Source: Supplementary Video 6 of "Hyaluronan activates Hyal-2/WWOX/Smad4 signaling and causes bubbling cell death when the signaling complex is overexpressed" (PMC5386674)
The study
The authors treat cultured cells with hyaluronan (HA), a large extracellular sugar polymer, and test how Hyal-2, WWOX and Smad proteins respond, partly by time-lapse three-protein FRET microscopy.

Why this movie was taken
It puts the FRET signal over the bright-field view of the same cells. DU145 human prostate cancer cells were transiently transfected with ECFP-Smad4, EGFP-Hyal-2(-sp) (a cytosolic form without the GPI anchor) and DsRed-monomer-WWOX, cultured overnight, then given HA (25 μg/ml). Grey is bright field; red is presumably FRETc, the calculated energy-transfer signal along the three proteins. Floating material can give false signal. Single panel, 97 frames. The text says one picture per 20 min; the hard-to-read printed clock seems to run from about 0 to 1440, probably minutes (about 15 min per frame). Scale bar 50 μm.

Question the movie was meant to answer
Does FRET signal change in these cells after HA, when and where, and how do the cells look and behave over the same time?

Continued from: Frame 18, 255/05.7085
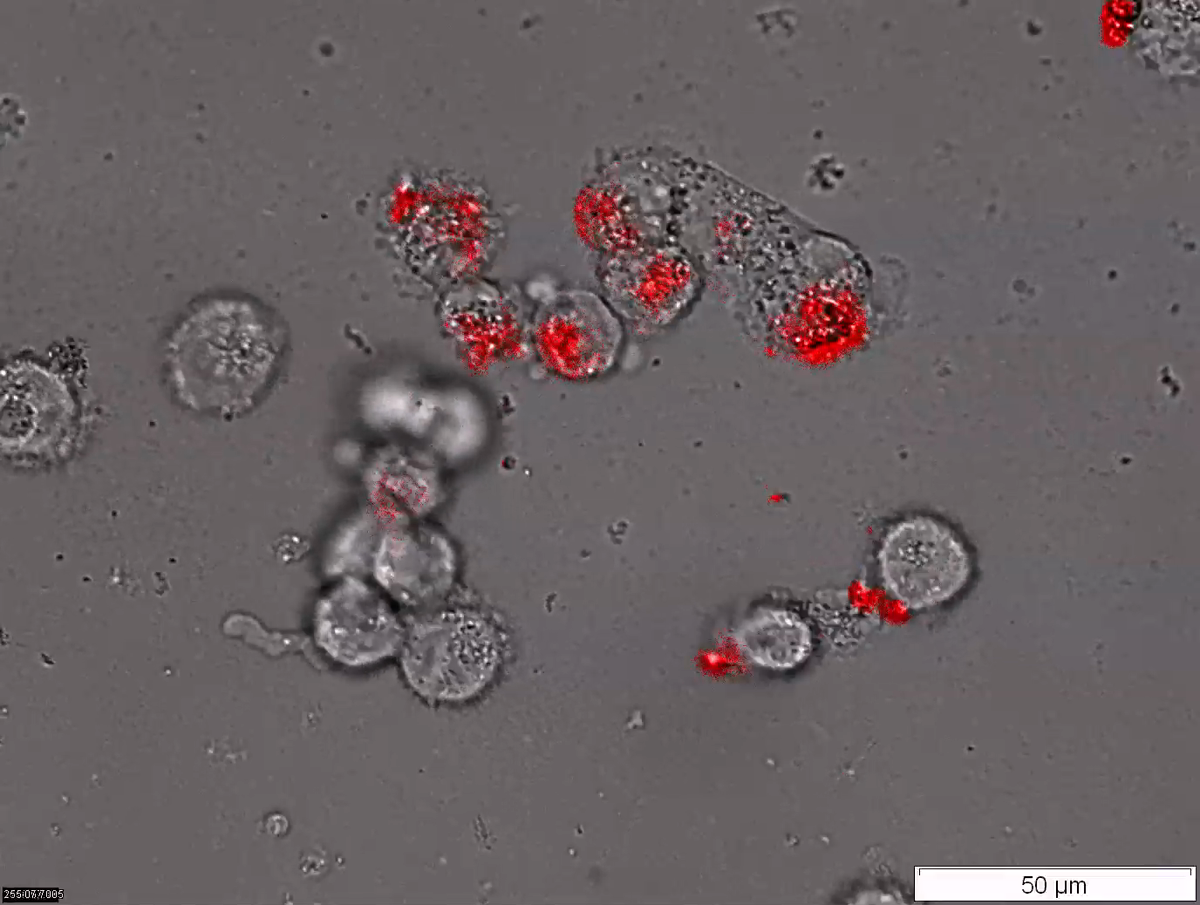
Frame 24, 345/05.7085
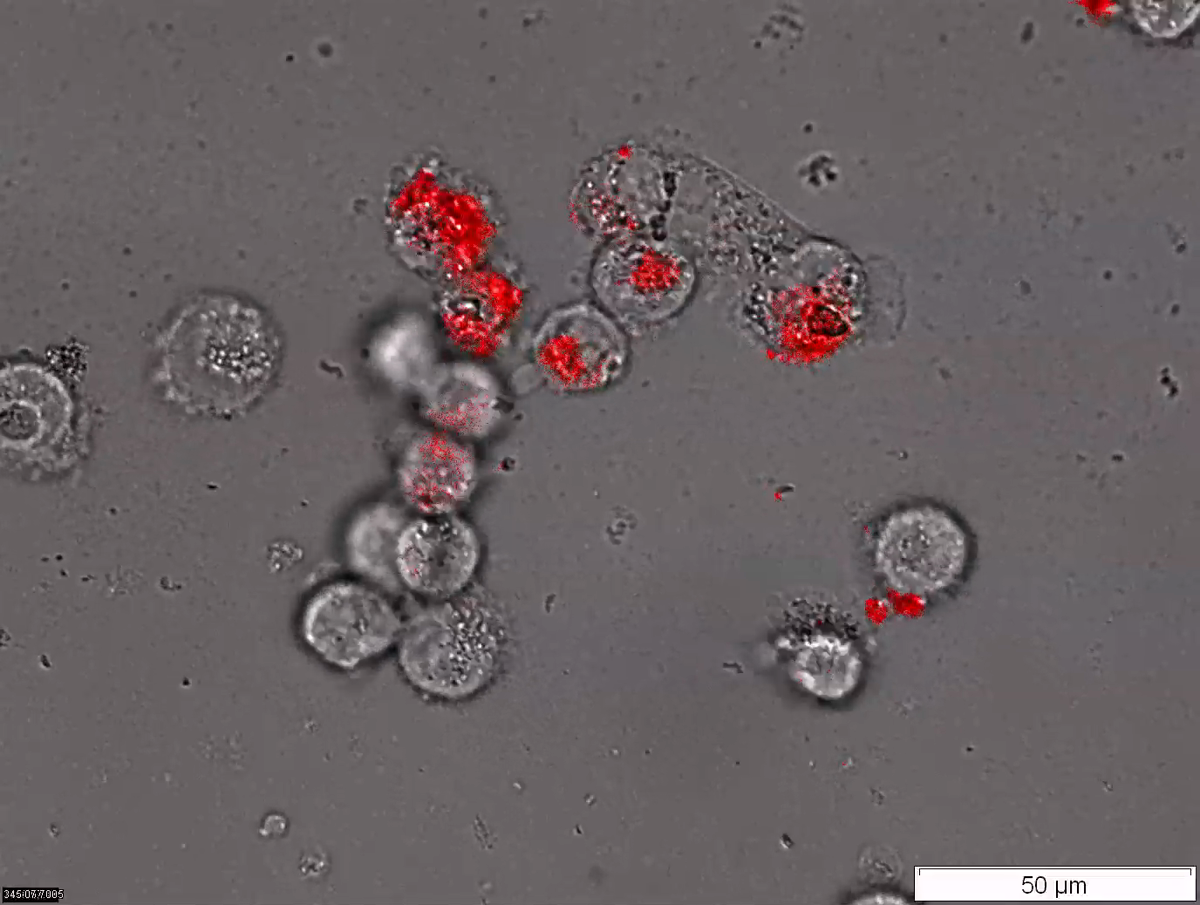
The Smad4–Hyal-2–WWOX signal now shifts in opposite directions in neighbouring cells, so "stable stores" was too broad. FRETc in the doublet jumps by 285 minutes along one side and across the contact, then persists, covering more of the upper cell by 345. Meanwhile the arched body's end nearest the doublet fades to specks, and the two round cells keep their compact interior patches. A global threshold change cannot explain this; local assembly and loss, or cells turning, could. The doublet's coarse granularity still leaves false FRET possible.

A blurred chain cell reveals faint FRETc as it sharpens around 315 minutes, so focus had probably hidden its signal.

The dark lone cell gains a broad, ruffled margin and loses its dark rim, favouring spreading over swelling. The lower-group cell loses its bulbous process within 15 minutes, consistent with bleb retraction. In the right-hand pair, the lower cell alternately rounds and stretches; its bright tip vanishes, returns and vanishes again, suggesting shape change or rotation rather than repeated complex assembly.

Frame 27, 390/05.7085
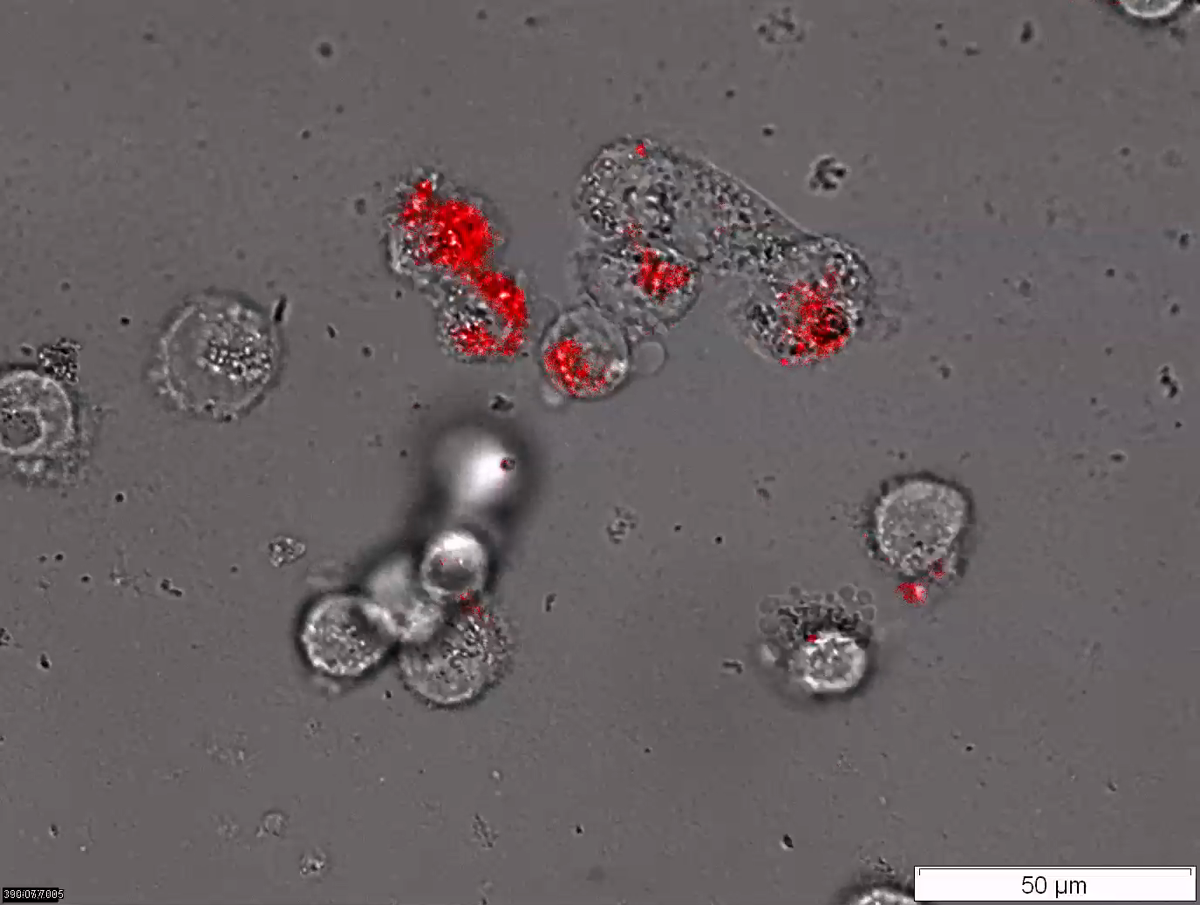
The chain has lost much of its hold on the dish: between 360 and 375 minutes its upper cells folded down toward the lower group and probably stacked above it, becoming a bright blur. Their faint Smad4–Hyal-2–WWOX FRETc vanished in the same step, so loss of focus explains this better than disassembly. A few specks now mark the lower group's contact edge, but overlapping cells could supply them.

Attached cells behave differently. The round cell touching the arched body loses its smooth rim and becomes flatter and granular, yet keeps its compact FRETc, so this store survives a marked shape change. Its neighbour also keeps its store while a new clear bleb, free of signal, swells from its side. FRETc at the far-end cell thins.

In the right-hand pair, the lower cell bears a cluster of small dark blebs by 390 minutes, suggesting cortical stress or early death. The bright knobs between the cells largely disappear as the pair separates, favouring loosely attached fragments over a stable signalling site.

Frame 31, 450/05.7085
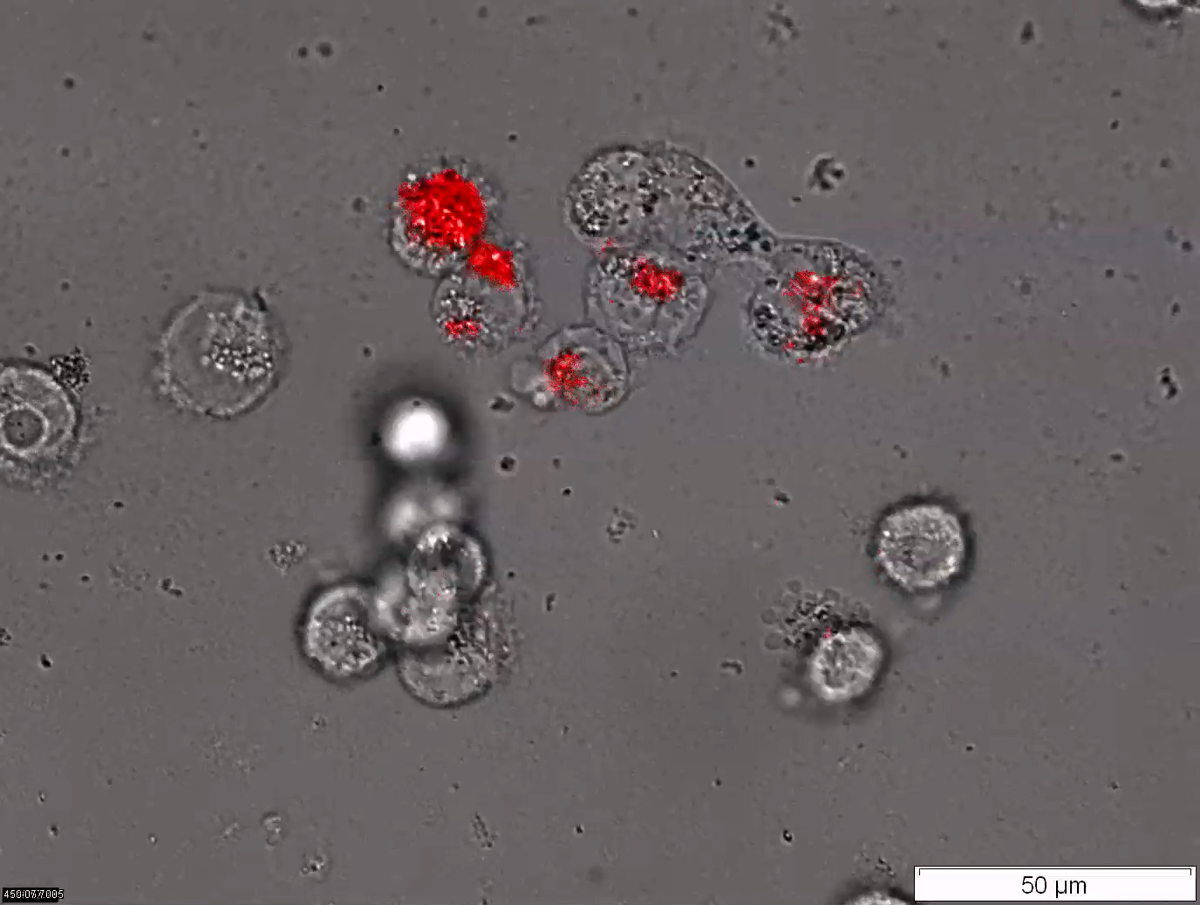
The Smad4–Hyal-2–WWOX signal is being consolidated within cells rather than recruited into new ones. In the doublet, FRETc spreads across most of the upper cell by 420 minutes, while its partner's continuous marginal band shrinks to a dense patch at the contact and a smaller one opposite. These opposite changes in touching cells argue against a global threshold shift; complexes may be relocating or clustering, though cell rotation would look similar. The partner's clearer, rounder outline further weakens my earlier rupture idea.

The round cell below loses one bleb as others swell on its opposite side, peak around 420–435 minutes and shrink by 450. All stay dark while its interior store persists, so the complex is probably held in the cell body. Such long-lived blebs suggest a weakened cortex.

The arched body draws in to a narrow bridge with the far-end cell, probably by contraction. In the right-hand pair, the last bright knob disappears and the upper cell is smoothly round, again favouring debris; the lower cell's bleb cluster persists.

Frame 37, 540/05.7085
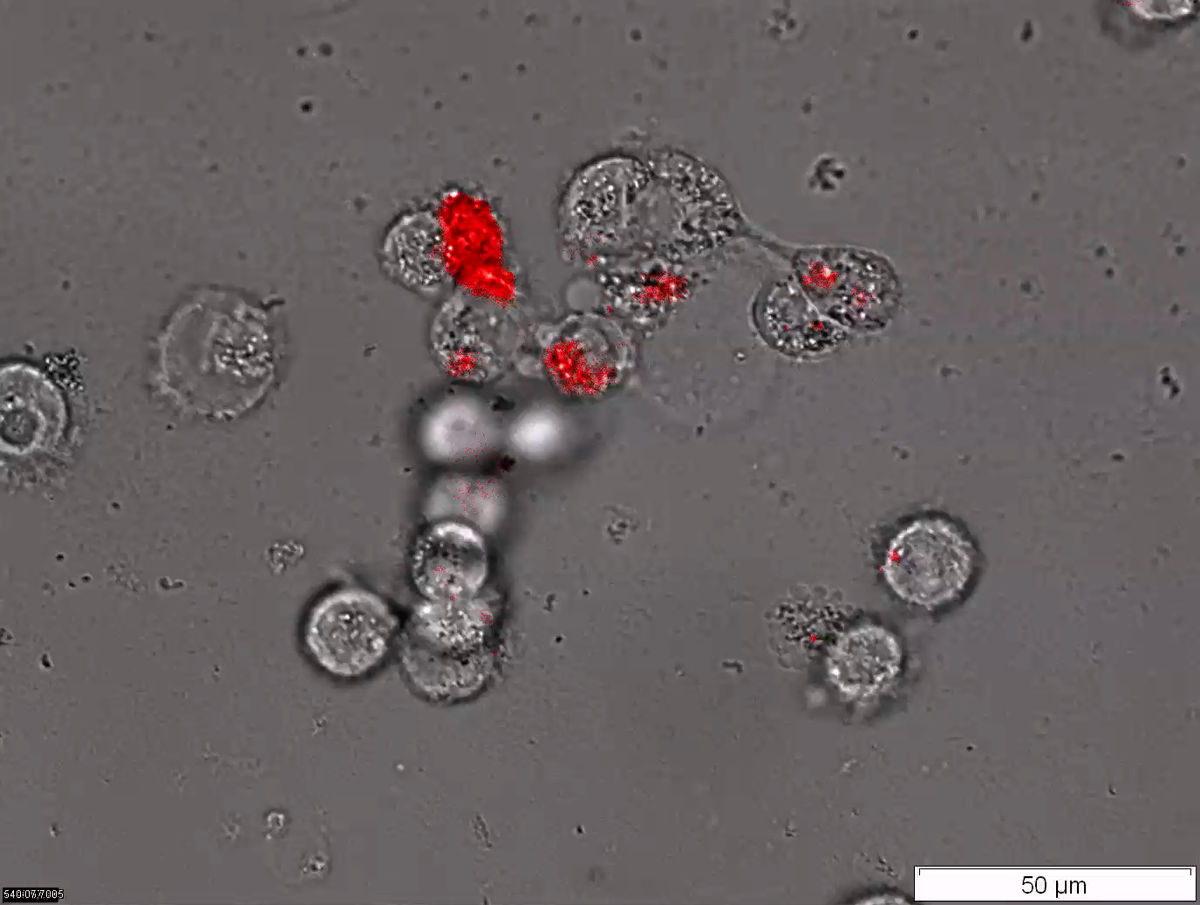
The round cell touching the arched body is probably dying by ballooning. A small clear bulge at about 465 minutes becomes a broad transparent bubble by 480 and reaches about 27 µm by 540. Meanwhile its granular body shrinks, and the bubble's outline fades almost to the contrast of the medium. Membrane has probably torn free of a failing cortex and filled with watery fluid, later leaking or thinning. The compact Smad4–Hyal-2–WWOX FRETc stays in the shrunken body and the bubble is dark, so this store is probably bound or aggregated. The flattening I called survivable at 390 was perhaps an early stage of injury. High complex levels may contribute to death, but one cell cannot show cause.

In the doublet, FRETc forms a dense mass reaching the contact, while a dark rounded lobe or previously overlapped cell emerges beside it. The bridge to the far-end cell thins to a tether, and that "cell" resolves into two. The blurred bright chain cell separates into two bodies by 540 minutes, through division or unstacking.

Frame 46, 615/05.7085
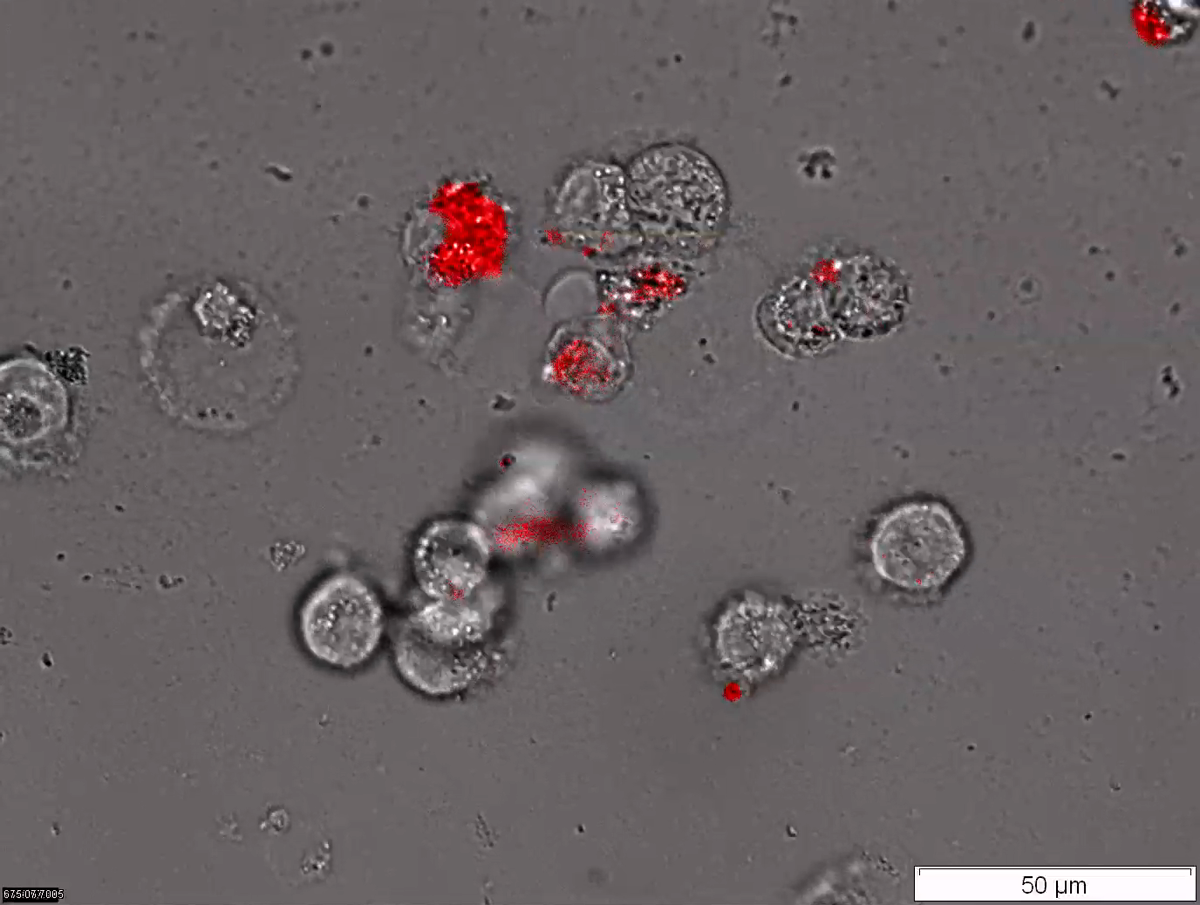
Ballooning death now extends to cells with no detectable Smad4–Hyal-2–WWOX complex. The dark lone cell keeps its ruffled, attached margin to about 645 minutes, then within 30 minutes becomes a faint, clear disc about 28 µm across while its granular contents collapse to one edge. Its earlier slow broadening was therefore probably real spreading, and the ballooning a separate, abrupt failure. Because this cell never shows FRETc, ballooning does not require the detectable complex, and transfection or culture stress could drive it.

The round cell below the doublet fails too. Its FRETc dwindles as it swells and clears, then between about 585 and 600 minutes it flattens into a ghost beside a faint bubble, probably as its membrane ruptures. Its neighbour keeps its compact FRETc, and the earlier ballooned body keeps its store beside an enlarging dark bleb. The doublet's dense signal becomes a crescent around its dark lobe.

The tether to the far-end pair disappears, probably snapping. A bright knob appears where the blebbing cell bore a dark bleb; dying material could explain it. The late FRETc streak across the blurred chain is unreliable because those cells are moving and out of focus.

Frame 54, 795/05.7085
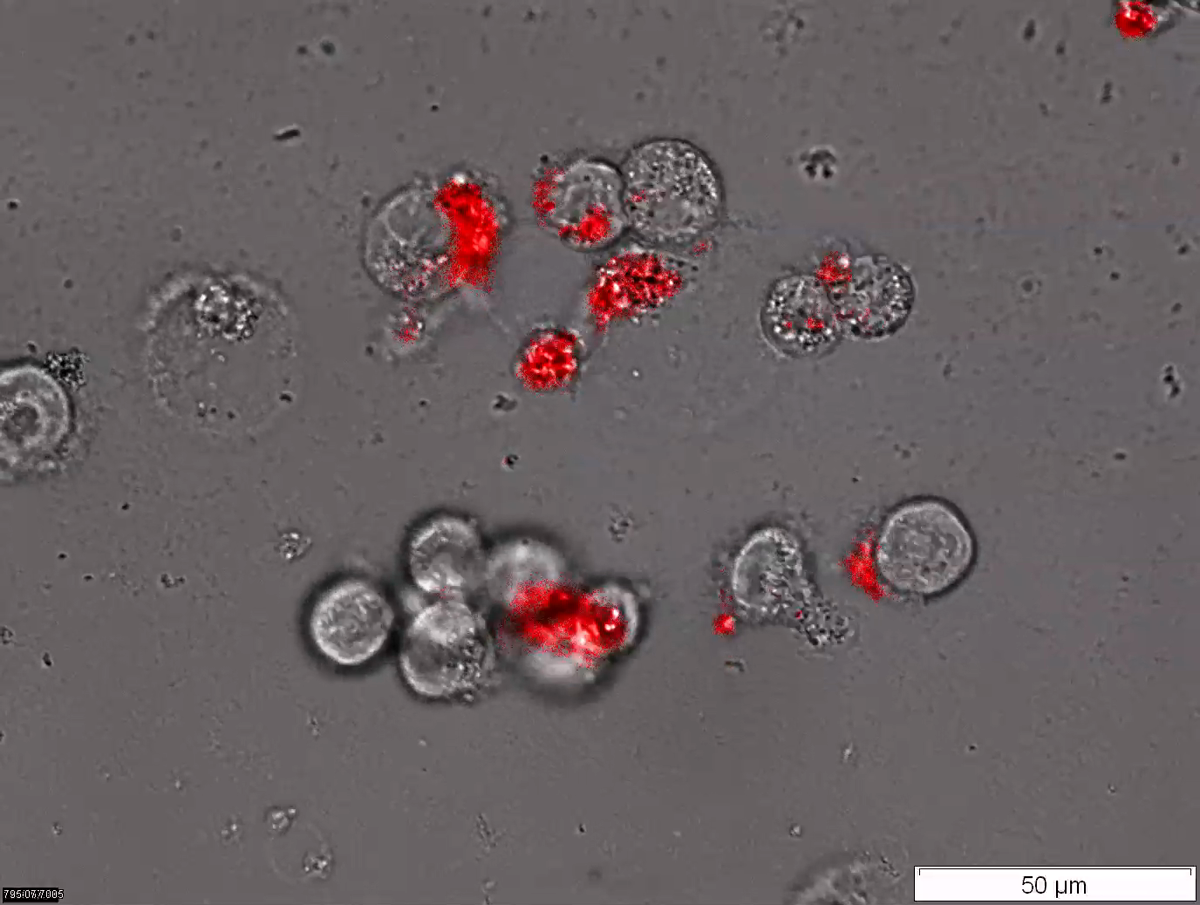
The cells rich in Smad4–Hyal-2–WWOX FRETc are condensing while watery lobes swell or collapse around them. The compact-store cell loses its clear rim and shrinks to about 11 µm, filled with signal, probably by condensation of a dying cell body; crowding can itself raise FRET. The dark bleb above it tapers by about 720 minutes and then gives way to a thin film strung between the doublet and nearby bodies, probably collapsed membrane. In the doublet, the dark lobe swells to nearly 20 µm and squeezes the FRETc crescent into a narrower band, so signal still stays out of the fluid-filled part.

New patches appear along one cell of the arched pair, late and alongside brightening elsewhere, so threshold may contribute. The blurred chain drops against the lower group by about 780, and its FRETc jumps; focus probably explains the jump, making the earlier streak more credible as cell signal.

Beside the right-hand pair's smooth, enlarging upper cell, ragged FRETc-positive material accumulates from about 720 while the cell body stays nearly dark, so captured debris is likely.

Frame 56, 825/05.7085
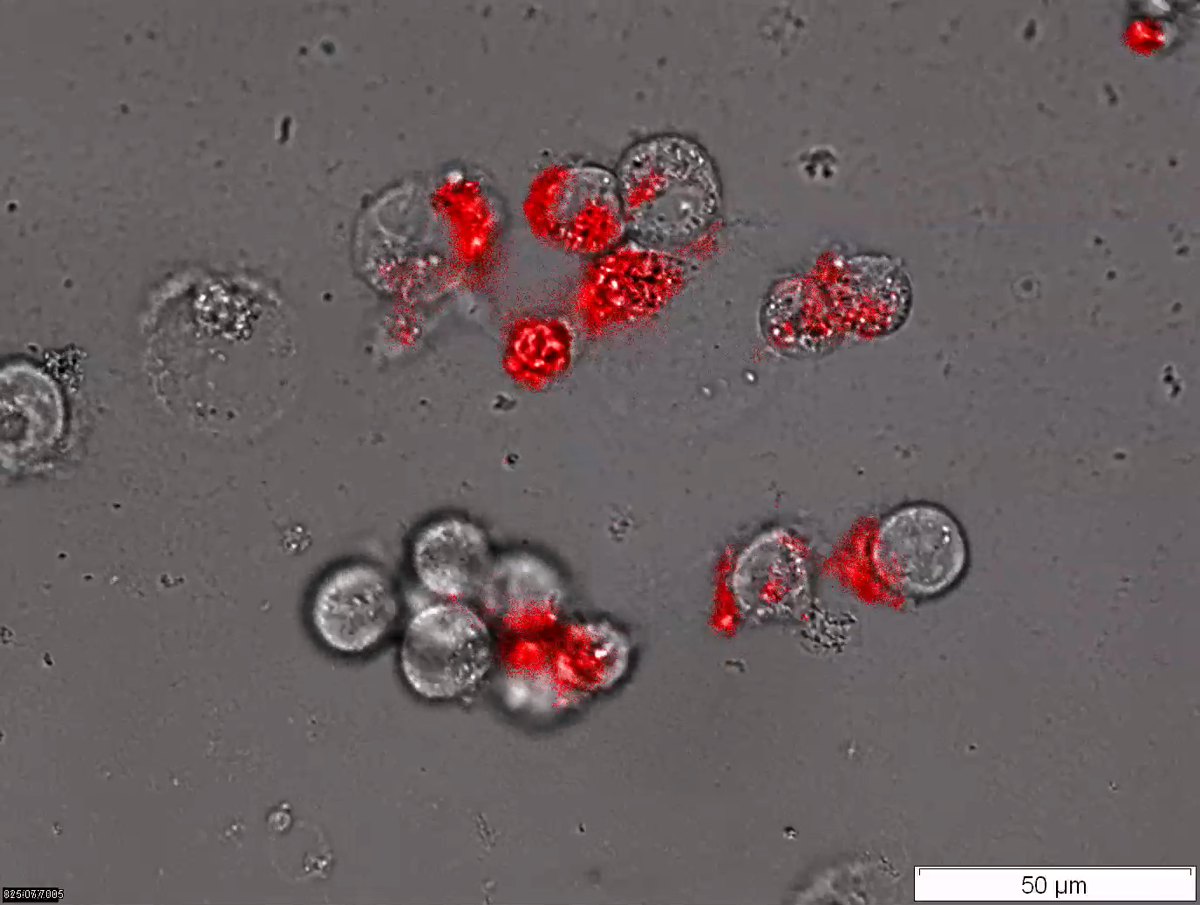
The Smad4–Hyal-2–WWOX signal rises across most FRETc-bearing cells over the same half hour, more than 13 hours after hyaluronan, and the total FRETc-positive area grows about 1.7-fold. One cell of the arched pair gains a broad marginal crescent, and its partner gains an interior patch. The far-end pair goes from a few spots to patches spanning both cells and their contact. A display threshold alone does not explain this, because the doublet's crescent and a floating clump at the field edge hold steady and cell-free medium away from the cells gains no signal. More complex may be forming, or proteins may be crowding as stressed cells condense; crowding can raise FRET without signalling. Speckled signal now spills past the ballooned body into the film and medium, through leaked protein, scattered light or threshold. Unlabelled or low-expressing cells would stay dark, as the lower group largely does. The chain's signal breaks into patches, so movement or focus also matters.

The doublet's dark lobe loses its sharp outline, probably as it leaks or thins. In the right-hand pair, the lower cell rounds up and its granular bleb cluster appears to be pinching off. FRETc in its interior is new, but the ragged material beside both cells brightens too, weakening a signalling interpretation.

